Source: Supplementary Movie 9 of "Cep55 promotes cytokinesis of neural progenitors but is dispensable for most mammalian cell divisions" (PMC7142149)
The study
The authors use Cep55-knockout mice and cells cultured from them to test the role of Cep55 and the ESCRT machinery in abscission, the cutting of the thin intercellular bridge that joins daughter cells at the end of division. In human cancer cell lines, Cep55 is known to recruit ESCRT-III proteins such as Chmp4B to the midbody, at the centre of the bridge.

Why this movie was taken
ESCRT-III is recruited transiently, so fixed cells might miss it; living cells were therefore filmed. These are immortalized mouse tail tip fibroblasts, Cep55-/-, stably expressing mouse Chmp4B-EGFP (green) and labelled with SiR-tubulin (magenta, microtubules). Single panel, widefield fluorescence, 40x objective. Z-stacks of 9 planes, 1 µm apart, were taken every 3 min; whether the movie shows a projection is not stated. A clock in minutes is printed at top left in the last frame (87 min). Scale bar 10 µm. According to the legend, an arrow added by the authors marks the intercellular bridge.

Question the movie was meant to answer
In a dividing fibroblast without Cep55, where is Chmp4B-EGFP over time, and what happens to the bridge between the daughter cells?

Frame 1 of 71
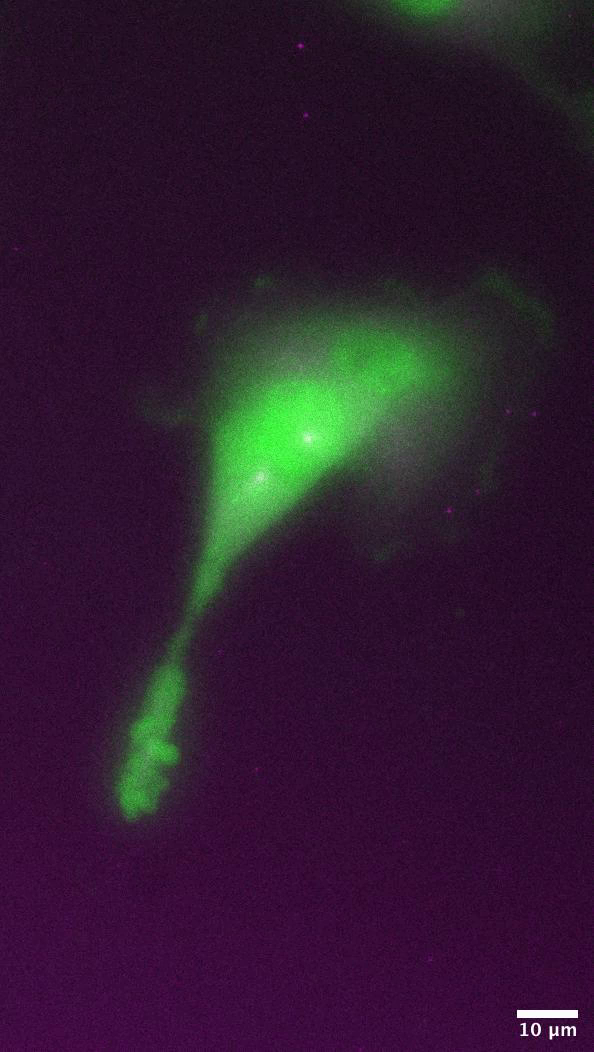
This Cep55-/- fibroblast has probably not yet divided: it is still elongated and anchored by a long tail with a lobed tip, and neither a furrow nor an intercellular bridge is visible. SiR-tubulin concentrates in two foci about 10 µm apart, one overlying the region brightest for Chmp4B-EGFP and the other beside it. These are probably separated centrosomes gathering microtubules before spindle assembly, which would suit late G2 or prophase, though without a DNA marker I cannot stage the cell. Chmp4B-EGFP is diffuse, as expected of a soluble ESCRT-III pool. It is brightest over the cell centre, partly because the cell is thickest there in widefield. A second, dimmer patch could be another nuclear lobe or an overlapping cell.

After the furrow ingresses, daughters normally stay joined by a microtubule-filled bridge with the midbody at its centre. In human cancer lines, Cep55 there recruits ESCRT-III, through TSG101 and ALIX, and Chmp4B assembles into filaments that help constrict and cut the membrane beside the midbody. The experiment asks whether, without Cep55, Chmp4B still concentrates at the bridge, even briefly, and whether the bridge is cut. The present even distribution is the baseline for that test.

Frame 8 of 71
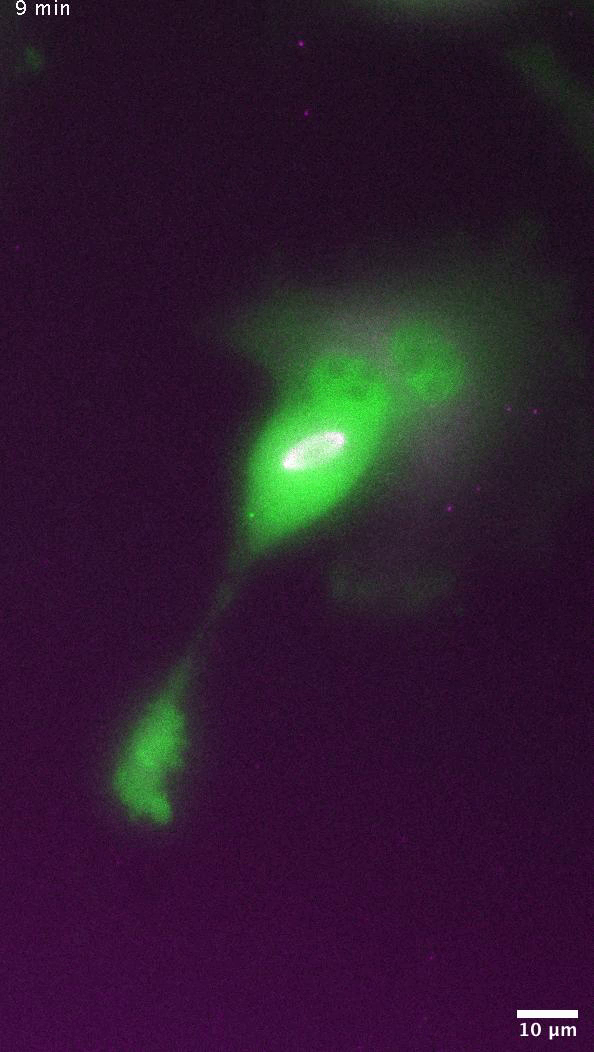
The fibroblast enters mitosis and builds a bipolar spindle within 9 min. The two centrosomal SiR-tubulin foci, 10 µm apart at the start, are brighter and only about 4 µm apart by 3 min. They then become the poles of a compact spindle that lengthens to about 11 µm by 9 min. Nuclear envelope breakdown probably allowed this, letting motors draw the poles together before microtubules and opposing motors pushed them out. The bright tubulin rim around a dimmer middle may mark chromosomes, but metaphase cannot be confirmed without a DNA marker.

The cell body rounds into an ovoid as its tail thins to a thread, leaving the adherent tip attached. Chmp4B-EGFP stays mostly diffuse, without clear enrichment on the spindle. One punctum near the tail base, possibly an endosome, is unrelated to a bridge, since no furrow exists.

Correction: the dimmer patch is probably not part of this cell's nucleus. Two interphase-looking nuclear profiles persist beside the spindle, suggesting a flat, overlapping, perhaps binucleate neighbour.

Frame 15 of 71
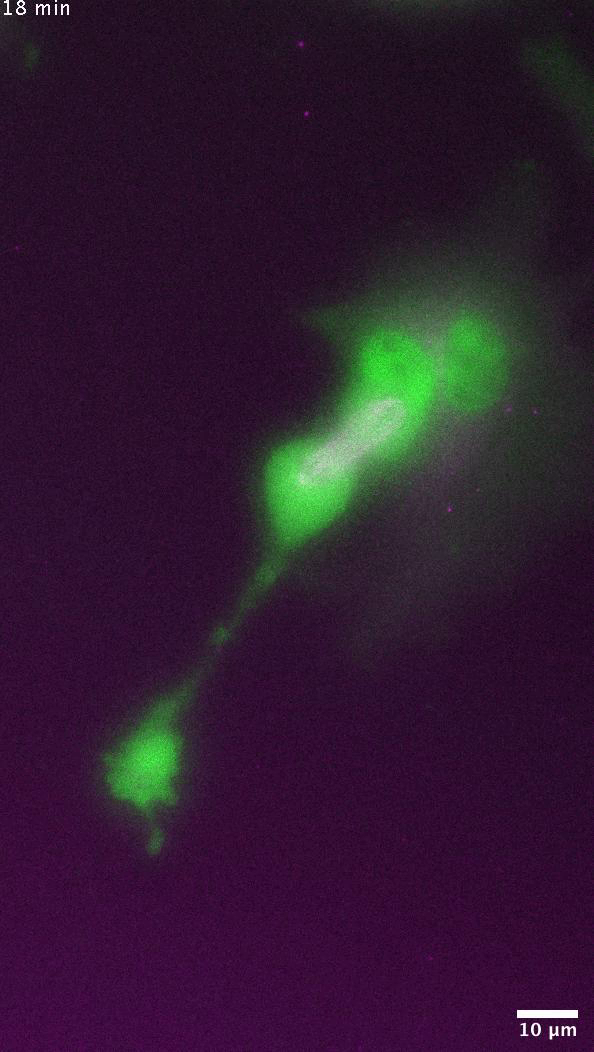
The fibroblast has entered anaphase and begun cytokinesis, with the decisive change coming between 15 and 18 min. Its spindle had lengthened gradually from about 11 to 15 µm, then reached about 21 µm in a single 3-min interval as a furrow pinched the cell into a dumbbell. SiR-tubulin is now dimmer at the poles and runs through the waist as a continuous band. This fits kinetochore fibres shortening while antiparallel microtubules bundle into a central spindle, which, with signals from it, would position a RhoA-driven actomyosin ring. Chromosome separation itself is inferred, since DNA is unlabelled.

Furrowing without Cep55 is expected: in human cells Plk1 keeps Cep55 off the central spindle until late mitosis, and it acts at the midbody. Chmp4B-EGFP stays diffuse in both halves, without enrichment at the furrow. This is not yet a test of recruitment, because the waist is still broad and no bridge or midbody exists. The tail persists and its tip keeps reshaping, so one future daughter inherits that attachment.

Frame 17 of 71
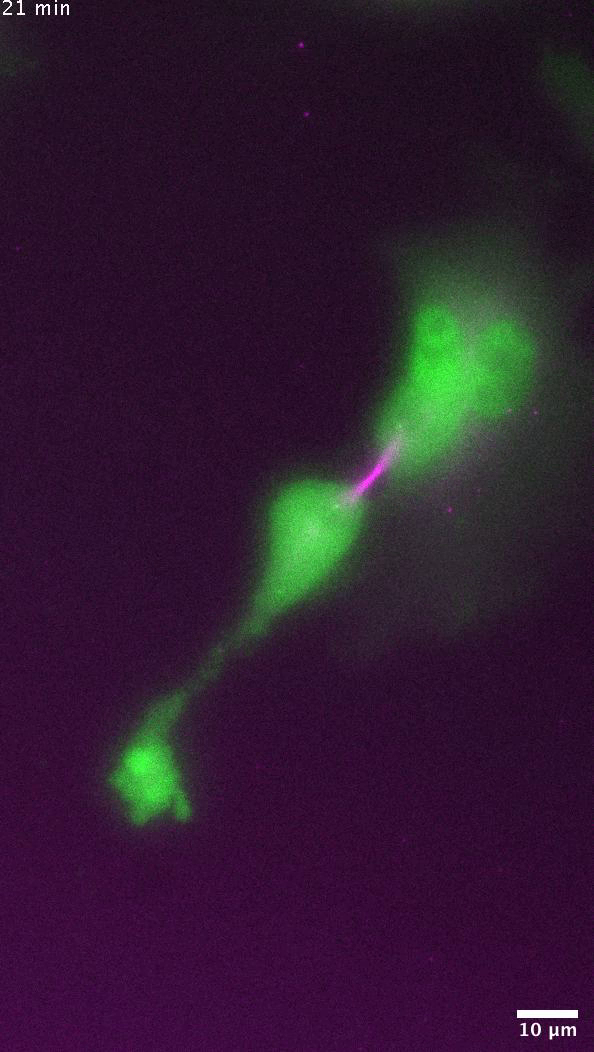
The daughters have finished furrowing within 3 min and are now joined only by a thin intercellular bridge. The contractile ring has squeezed the broad central spindle, about 4-5 µm wide at 18 min, into a SiR-tubulin bundle little more than 1 µm across and roughly 15 µm long, which fans out where it enters each daughter. Packing of antiparallel microtubules, probably by crosslinkers such as PRC1 and centralspindlin, would explain its brightness. No tubulin gap marks a midbody yet. A faint tubulin focus inside the tail-bearing daughter is probably its centrosome.

Early bridge assembly therefore does not need Cep55. Chmp4B-EGFP stays diffuse in both daughters and shows no focus on the bridge, but this is not yet evidence of failed recruitment: in human cell lines ESCRT-III accumulates later, often tens of minutes after furrowing. The daughters' facing edges have drawn apart, perhaps aided by the tail's adhesion, so the bridge may already be under tension.

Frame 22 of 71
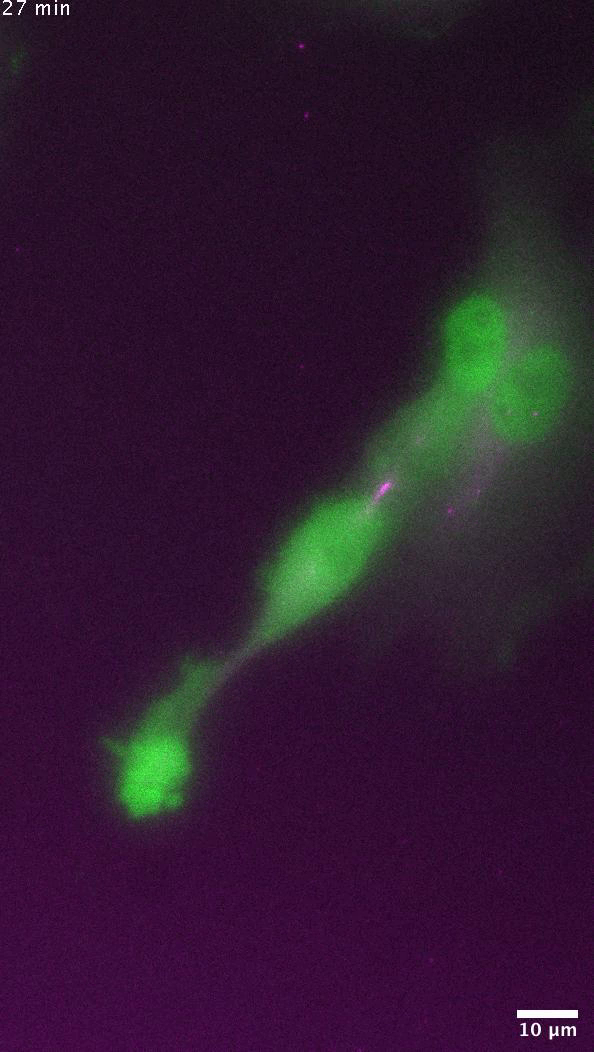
The daughters are leaving mitosis and spreading again, while the midzone microtubules between them compact into a short stalk. Most of this happens by 24 min. The bright SiR-tubulin bundle, roughly 11 µm long within its fanned ends, falls to about 4-5 µm and its total signal more than halves; by 27 min the length has changed little and the core is still nearly as bright. Microtubules outside the crosslinked overlap are therefore probably depolymerizing or being released, leaving a stable core that flanks the future midbody. Tilt or defocus could exaggerate the loss.

As Cdk1 activity falls, cortical tension probably relaxes and adhesion returns. The tail-free daughter flattens and extends back toward its sister, so their edges now nearly meet around the bridge. This weakens my suggestion of sustained bridge tension.

A shorter bundle is not abscission: the core persists, and no cut is visible. Chmp4B-EGFP remains diffuse without a distinct bridge focus, although overlapping cytoplasm could hide a weak one. Only 6 min after the thin bridge appeared, its absence still says little about Cep55.

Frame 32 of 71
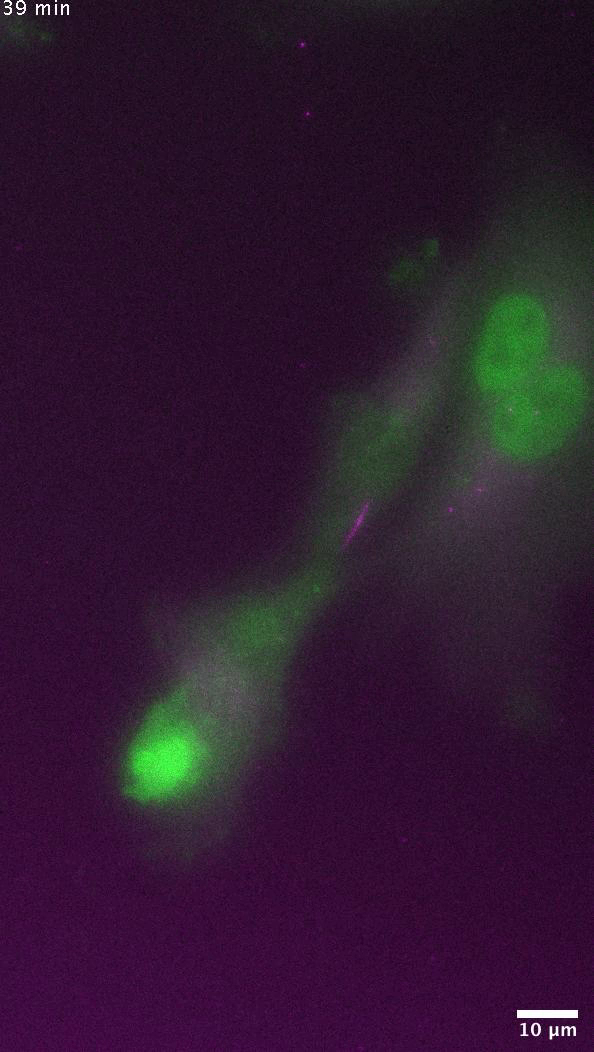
The daughters continue to respread, and as they move apart they stretch the microtubule bundle between them. The tail-bearing daughter flows down its old tail: the thread fills and widens by 33 min, and by 39 min the rounded body has flattened into a broad lamella with only a tapered neck reaching the bridge. Chmp4B-EGFP dims in both daughters, probably because thinner cells hold less protein along the optical path. A hazy SiR-tubulin array in each suggests interphase microtubules are regrowing.

The bundle lengthens gradually from about 6 to 8 µm, narrowing and dimming. Traction on a still-connected bridge, with some microtubule loss, would explain this; tension therefore seems to be returning after the brief approach. The bundle remains continuous, so there is no sign of cutting.

About 18 min after the bridge formed, Chmp4B-EGFP shows no focus on it. One small punctum at 39 min lies in the tail-bearing daughter, roughly 8 µm from the bundle's end, and is possibly endosomal. Recruitment could still come later.

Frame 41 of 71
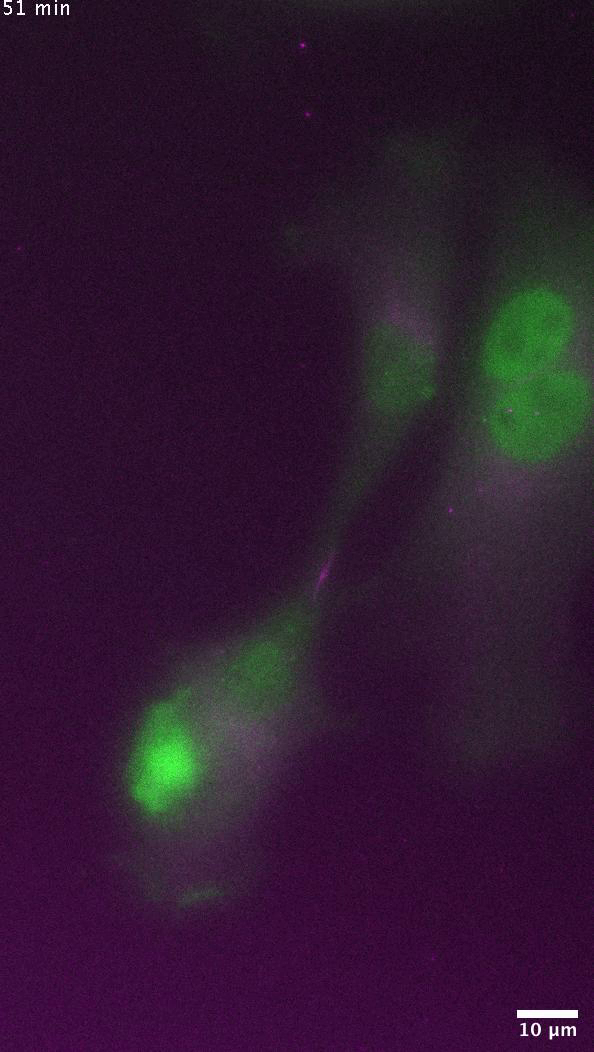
The daughters are re-entering interphase and moving apart while still tethered. The tail-free daughter extends a forked leading edge and draws its rear into a long taper, and the distance between nuclei grows from about 37 to 55 µm. Diffuse Chmp4B-EGFP now resolves into an oval in each daughter, as in the neighbour's nuclei, so nuclear envelopes have probably re-formed. A SiR-tubulin haze lies on each nucleus's far side from the bridge, suggesting outward-facing microtubule arrays.

The bundle stays about 8 µm long, so the tapering cell bodies take up most of the stretch. By 51 min it is dimmer, with its strongest signal near its middle, consistent with microtubule loss from the flanks. No cut is visible.

Thirty minutes after bridge formation, Chmp4B-EGFP shows no bridge focus; the punctum stays 5-8 µm away.

The tail tip stays much brighter for Chmp4B-EGFP than the lamella that spreads past it, without a distinct microtubule array of its own. Widefield signal rises with thickness, so the tip may be a thick, adherent part of this daughter's tail; an overlapping cell or fragment would look the same.

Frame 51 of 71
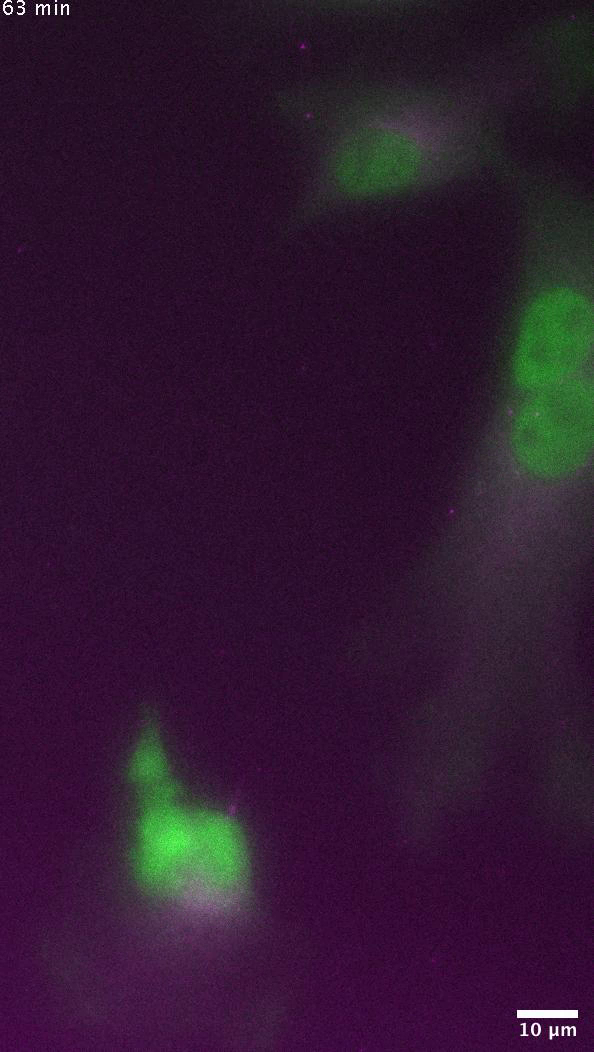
The sisters come apart in two steps, and by 63 min, about 42 min after the bridge formed, the Cep55-/- daughters are separate. Between 51 and 54 min the tail-free daughter pulls in its long taper and its nucleus jumps about 12 µm away, so the visible cytoplasmic link is lost on its side. The microtubule bundle is drawn some 8 µm after it but remains at the tip of a thin, Chmp4B-EGFP-containing stalk from the other daughter; nothing visible spans the gap beyond. The bundle then drifts back and compacts to about 4 µm by 60 min. Within the next 3 min this daughter recoils, and what is probably the same tubulin structure now lies at her edge, some 45 µm away. Such sudden release means something had held the stalk taut: a membrane tether too thin to see, or a tip stuck to the substrate after an earlier cut. Her thickening at 63 min includes overlap with the brighter Chmp4B-EGFP mass, because total signal there barely changes.

Chmp4B-EGFP forms no clear focus at the bundle's centre. At 60 min only, a faint patch about 2 µm across lies beside its sister-facing part, possibly a bead of cytoplasm, possibly brief ESCRT-III assembly; the authors score this bridge as lacking Chmp4B-EGFP. Separation thus occurred without clear recruitment. Traction can break bridges without ESCRT in human fibroblasts (PMC5823655), but whether rupture or scission acted here is unresolved.

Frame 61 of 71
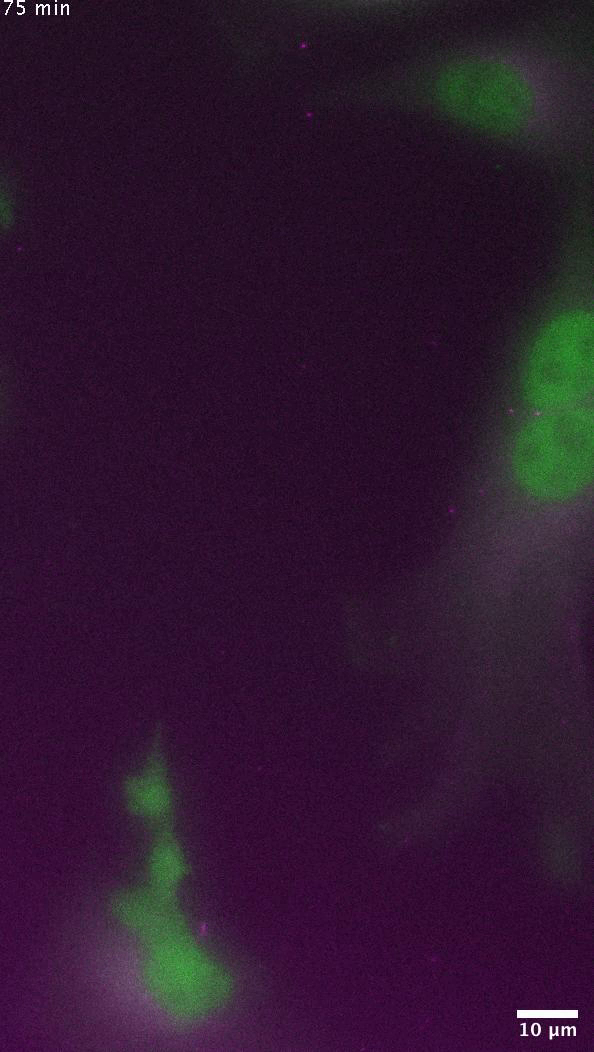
The sisters now behave as independent migrating cells, confirming that separation has lasted without Cep55. Each crawls about 20 µm in 12 min, widening the distance between nuclei from roughly 115 to 150 µm. The far daughter trails a thinning rear process, with its SiR-tubulin haze ahead of the nucleus; the other covers half its distance by 66 min, then slows, probably as residual tension dissipates and ordinary traction takes over.

The short SiR-tubulin structure, about 2 µm long, travels beside that daughter's nucleus throughout, strengthening the midbody-remnant interpretation: this sister probably retained it, inside or on its surface. Chmp4B-EGFP forms no clear focus there. In one of the study's Cep55+/+ cells, by contrast, the retained remnant gained a bright Chmp4B-EGFP focus about 10 min after the sisters parted. Recruitment after separation would not explain the cut anyway.

A flat nucleus emerges from beside the brighter Chmp4B-EGFP mass by 66 min. A strand joins the two at 72 min, and as the mass narrows and dims by 75 min the nuclear region brightens. This favours shared cytoplasm, with the mass as this daughter's rear, though overlapping cells remain possible.

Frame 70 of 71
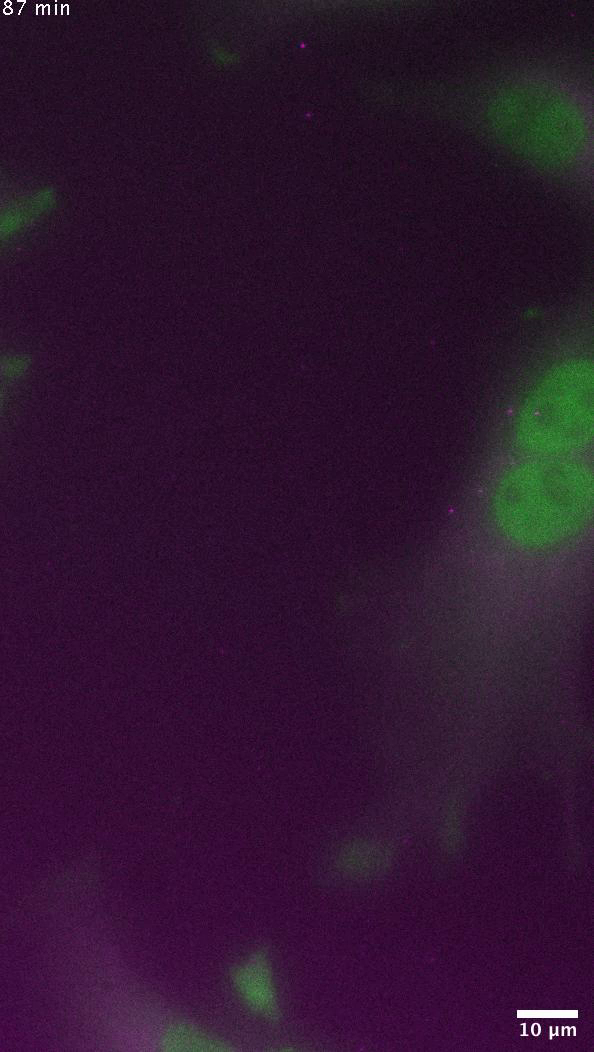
The separated sisters continue their independent lives, with no reconnection visible. The near daughter draws in the lobed, Chmp4B-EGFP-bright material behind its nucleus: the trailing lobe moves about 17 µm by 78 min, then slows to about 2 µm in the last interval, while the probable nucleus shifts much less and leaves the view. Rear de-adhesion and actomyosin contraction would produce this fast, decaying recoil. The lobes' coordinated retraction favours a process of this daughter, though an overlapping cell is not excluded. The far daughter crawls about 10 µm, with its rear process still trailing.

The probable midbody remnant stays with the near daughter and can be followed to 81 min, when it nears the edge of the view. It lies at the margin of a Chmp4B-EGFP-bright region at 78 min and within it at 81 min. That region spans several micrometres and forms as the rear is drawn in, so it is probably compacted, overlapping cytoplasm rather than ESCRT-III assembly, but it would hide a small focus on the remnant.

Overall, this Cep55-/- fibroblast completed division with no clear Chmp4B-EGFP focus on its bridge. Chmp4B is therefore not shown to have cut it, but undetected recruitment and mechanical rupture both remain possible.

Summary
Cell division ends when microtubules and an actomyosin ring reduce the connection between sisters to a thin bridge, which must then be cut. This Cep55-/- fibroblast formed a bipolar spindle by 9 min, and its spindle elongated sharply as it furrowed between 15 and 18 min. By 21 min a bright SiR-tubulin bundle marked the bridge. By 24-27 min it had compacted to a short core as the daughters began to respread. Probably pulled by renewed traction, it then stretched from about 6 to 8 µm by 39 min while dimming. By 51 min nuclei had probably re-formed. Separation came in two steps: the tail-free daughter sprang away between 51 and 54 min, leaving the bundle on a thin stalk of its sister; between 60 and 63 min the stalk recoiled, carrying the probable midbody remnant about 45 µm. That was about 42 min after bridge formation. The sister kept the remnant until at least 81 min, and both migrated without visible reconnection to 87 min. Chmp4B-EGFP stayed diffuse through division and later appeared enriched over the nuclei.

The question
The movie answers it partly. Chmp4B-EGFP is diffuse in the dividing cell (frames 1-15) and forms no clear focus at the bundle's centre from 21 to 60 min (frames 17-49). One punctum stays 5-8 µm away, and a faint patch beside the bundle at 60 min only is ambiguous. The bridge nevertheless ends: the sisters are separate by frame 51 and remain so in frame 70. The study's Cep55+/+ films set the scale. Two show Chmp4B-EGFP on a standing bridge (Supplementary Movies 7 and 10), clear only after more than an hour; in Movie 8 the sisters part without a visible bridge focus, and one appears on the remnant about 10 min later. Absence during 42 min in one knockout cell therefore fits a Cep55 requirement but does not prove it. Without a membrane marker, neither the moment nor the mechanism of cutting can be fixed.

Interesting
First, the bridge's end looks mechanical in part. Traction might rupture it, as reported without ESCRT in human fibroblasts (PMC5823655), or merely reveal an earlier cut. That tension was released is fairly likely; that it caused separation is a guess. A membrane marker, laser cutting, low-adhesion micropatterns and Chmp4B depletion could separate these.

Second, Chmp4B-EGFP appears concentrated over interphase nuclei, with darker, nucleolus-like spots in the neighbour. Cep55+/+ cells show the same, so it does not depend on losing Cep55. It could be a nuclear pool, cleaved EGFP or greater thickness there. Confocal imaging with a DNA marker, blotting for free EGFP and antibody staining of untagged Chmp4B would test it.

Third, the overlapping neighbour shows paired nuclear profiles that stay together throughout, so it is probably binucleate, perhaps from an earlier failed cytokinesis. A similar paired-nucleus cell lies beside the dividing cell in a Cep55+/+ film (Supplementary Movie 7), so immortalization or overexpression may be enough. Counting binucleate cells with a membrane marker in wild-type, knockout and rescued cultures would help.

